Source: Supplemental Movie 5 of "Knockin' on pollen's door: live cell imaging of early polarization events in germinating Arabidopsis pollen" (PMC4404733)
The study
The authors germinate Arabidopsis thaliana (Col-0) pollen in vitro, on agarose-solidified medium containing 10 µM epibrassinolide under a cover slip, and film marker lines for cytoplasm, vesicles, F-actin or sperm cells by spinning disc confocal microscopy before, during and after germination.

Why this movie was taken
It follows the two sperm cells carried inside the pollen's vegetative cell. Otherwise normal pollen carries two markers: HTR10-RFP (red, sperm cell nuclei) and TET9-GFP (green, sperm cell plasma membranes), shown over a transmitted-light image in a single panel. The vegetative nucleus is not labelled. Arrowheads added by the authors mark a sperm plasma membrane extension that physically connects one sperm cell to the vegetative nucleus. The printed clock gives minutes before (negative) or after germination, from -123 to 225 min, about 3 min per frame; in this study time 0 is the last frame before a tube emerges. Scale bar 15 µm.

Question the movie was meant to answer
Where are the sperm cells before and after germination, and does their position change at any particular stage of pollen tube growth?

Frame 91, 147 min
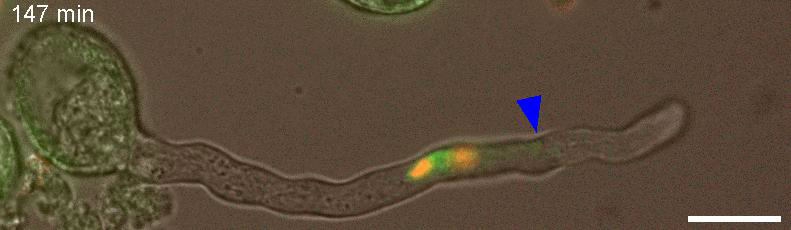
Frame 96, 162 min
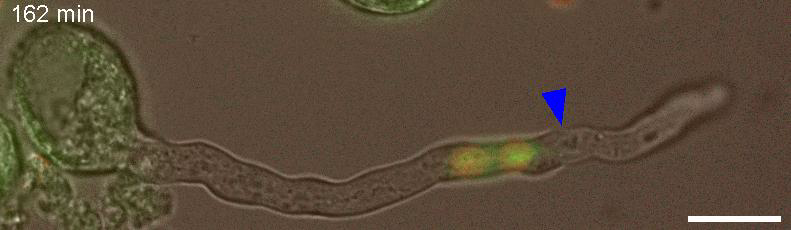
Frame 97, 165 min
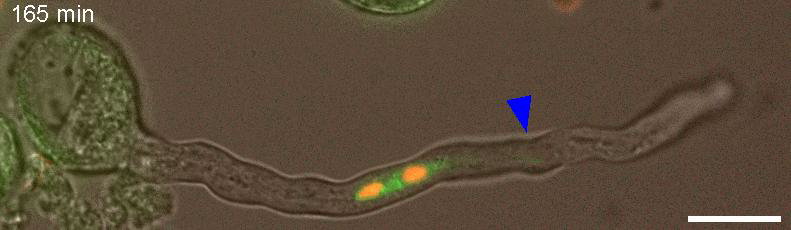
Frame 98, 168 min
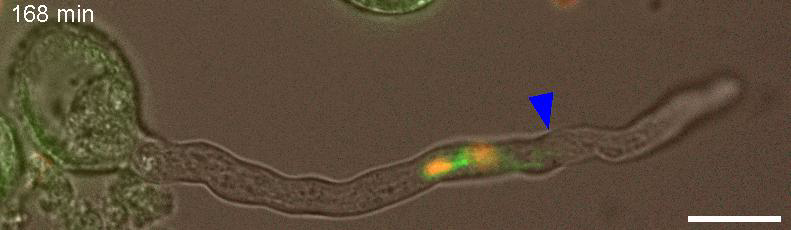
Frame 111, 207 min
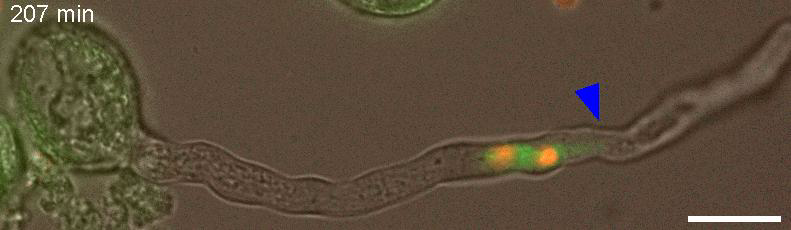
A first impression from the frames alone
The leading end of the male germ unit stays parked at the tube's narrowing while the sperm cells swing behind it. Seen: from 147 to 225 min the authors' arrowheads for the extension's end nearly all fall within about 5-7 µm of the wide-to-narrow shoulder, the clearest exception being 207 min. The front sperm nucleus ranges over about 20 µm behind it, including the 17 µm swing at 165 min, and in the frames shown never clearly passes the shoulder. After 162 min it stops gaining on the tip: its distance to the tip falls from about 60 µm at entry to about 35 µm, then grows to over 40 µm by 195 min. My notes described free shuttling and did not connect it to tube geometry. Inference: the unlabelled vegetative nucleus may be lodged at, or squeezing into, the narrower segment, so that the sperm cells move on a tether with a nearly fixed end. Rivals: the thread becomes invisible where the tube leaves focus, the arrowheads are approximate, or the cargo normally waits at a set distance.

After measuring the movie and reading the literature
Sperm cargo hovers near a pollen tube kink
In one Arabidopsis pollen tube, the front of the thread leading the two sperm cells hovered for over an hour near a spot where the tube becomes slightly thinner and changes depth, but the movie cannot show whether that spot held it back or whether it was simply keeping a usual distance behind the tip.

What cannot be tested comes first. This is one tube; the vegetative nucleus is unlabelled; no other movie opened labels this cargo (0 of 3); and the tip leaves the tracked range at 195 min. The cause of the behaviour is therefore undecided.

In flowering plants two non-motile sperm cells travel inside the pollen tube, tied by a membrane thread to the vegetative nucleus that leads them. The first reader noticed that from 147 min the thread's end stays by a step in the tube while the sperm swing behind, and suggested the nucleus is lodged there.

The clustering is real where it is marked. With the step at zero, 20 of 21 arrowheads from 147 to 225 min lie within 5 µm; their spread (SD 2.7 µm) is about half that of the front sperm nucleus (5.0 µm), which passes the step in 0 of 27 frames. A green-signal end found without the arrowheads agrees (r=0.91). But in four of the six unmarked frames it lies 3-13 µm behind the step.

For lodging: the end advanced 1.2 µm per µm of tip growth before the step and 0.2-0.4 afterwards, and after 165 min a fixed place fits slightly better than a fixed lag (SD 2.1 against 2.8 µm).

Against: the end moves about 0.4 µm for each µm moved by the front sperm nucleus and reaches 8 µm beyond the step. Its distance behind the tip, 31-43 µm from 162 to 195 min, is compatible with the published 42.2±12.0 µm for the vegetative nucleus, of which it is only a proxy. It had paused at 126-135 min short of the step. The narrowing is exaggerated: the walls' bright and dark lines swap at the step, so the tube changes depth there, and averaging the edges gives about 15-20% thinning (averaging mine). Torenia nuclei and sperm crossed 1 µm gaps in 7 of 7 tubes that got through.

Vacuole-like inclusions appear beyond the step from 162-165 min. Their rear edge follows the thread in my hand marks only, not in automatic ones, and the cargo neared the step before they appeared.

I lean (0.45) to ordinary, saltatory positioning behind a slow tip, coinciding with a slight step and a focus change that may mark a growth pause; that is inference. The paper measures only entry into the tube; Figure 7 stops at 123 min, and Figure S5 records second growth lags. Supplements 1-3 remain unopened. A labelled vegetative nucleus in several tubes, imaged in depth, would decide it.

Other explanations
1) Thread fades from focus at the shoulder (0.22 as main cause, plausible part-cause). For: wall contrast reverses there. Against: green detected to about +8 µm at 207 min; end moves with the nuclei.
2) Vegetative nucleus mechanically held at the narrowing (0.15). For: slope drop, fixed place fits slightly better than fixed lag, arrowhead spread about half that of the front sperm nucleus. Against: only about 15-20% thinning; Torenia nuclei and sperm crossed 1 µm gaps in 7 of 7 tubes that got through (PMC5431147); the green end repeatedly passes the shoulder; nucleus unlabelled, so untested.
3) Vacuole ahead limits advance (0.1). For: inclusions occupy much of the segment beyond the shoulder from 165 min; hand-marked rear edge follows the green end (r=0.54, first differences r=0.50, n=21, median gap 6.5 µm). Against: automatic rear edges at three thresholds do not reproduce it (r -0.003 to 0.34, none significant); arrowheads were visible while marking; the end was near the shoulder at 141-147 min, before the inclusions.
4) Arrowhead inaccuracy: unlikely where arrowheads exist (r=0.91, n=21), but the frames lacking them include the largest departures. Remaining 0.08: other causes.

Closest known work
Nearest: PMC5431147 (opened, passages). Torenia tubes in 1 µm microgaps: the vegetative nucleus rounds up at the gap, the front sperm collides with it, then all pass (7 of 7). Same: cargo at a narrowing, front held while sperm close up. Differs: severe artificial gap, labelled nucleus, passage.
PMC11211427 (opened, passages): Arabidopsis vegetative nucleus keeps a relatively fixed 42.2±12.0 µm from the tip with reversals and pauses. Similar lag; tube geometry not treated in the passages read.
PMC7921805 (opened, passages): saltatory sperm movement, stationary phases of several minutes, sperm able to move apart from the nucleus. Covers the swings.
PMC7529407 (opened, passages): nucleus at fixed distance from tip, lost in LINC mutants.
PMC8062503 (opened, passages): nucleus ahead in 96-100% of tubes in one class; large vacuole in a mutant cross-section.
Left as new: one tube in which the front of the unit hovers over an hour near a mild natural step without the sperm nuclei passing; cause unknown.

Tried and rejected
The vacuole idea looked attractive from hand marks (r=0.54) but failed with automatic edges at three thresholds. The first automatic tip finder failed and was replaced by change against pre-growth frames; it saturates at +42.5 µm, so no tip distance is claimed after 195 min. The first red segmentation was swamped by background and redone on a straightened tube. A smooth zone between green end and inclusions in late frames could be the vegetative nucleus, but nothing labels it. Arrowheads clustering as pure annotation error: not favoured, given r=0.91. Not run: Image1-3, a uniform-width control tube.

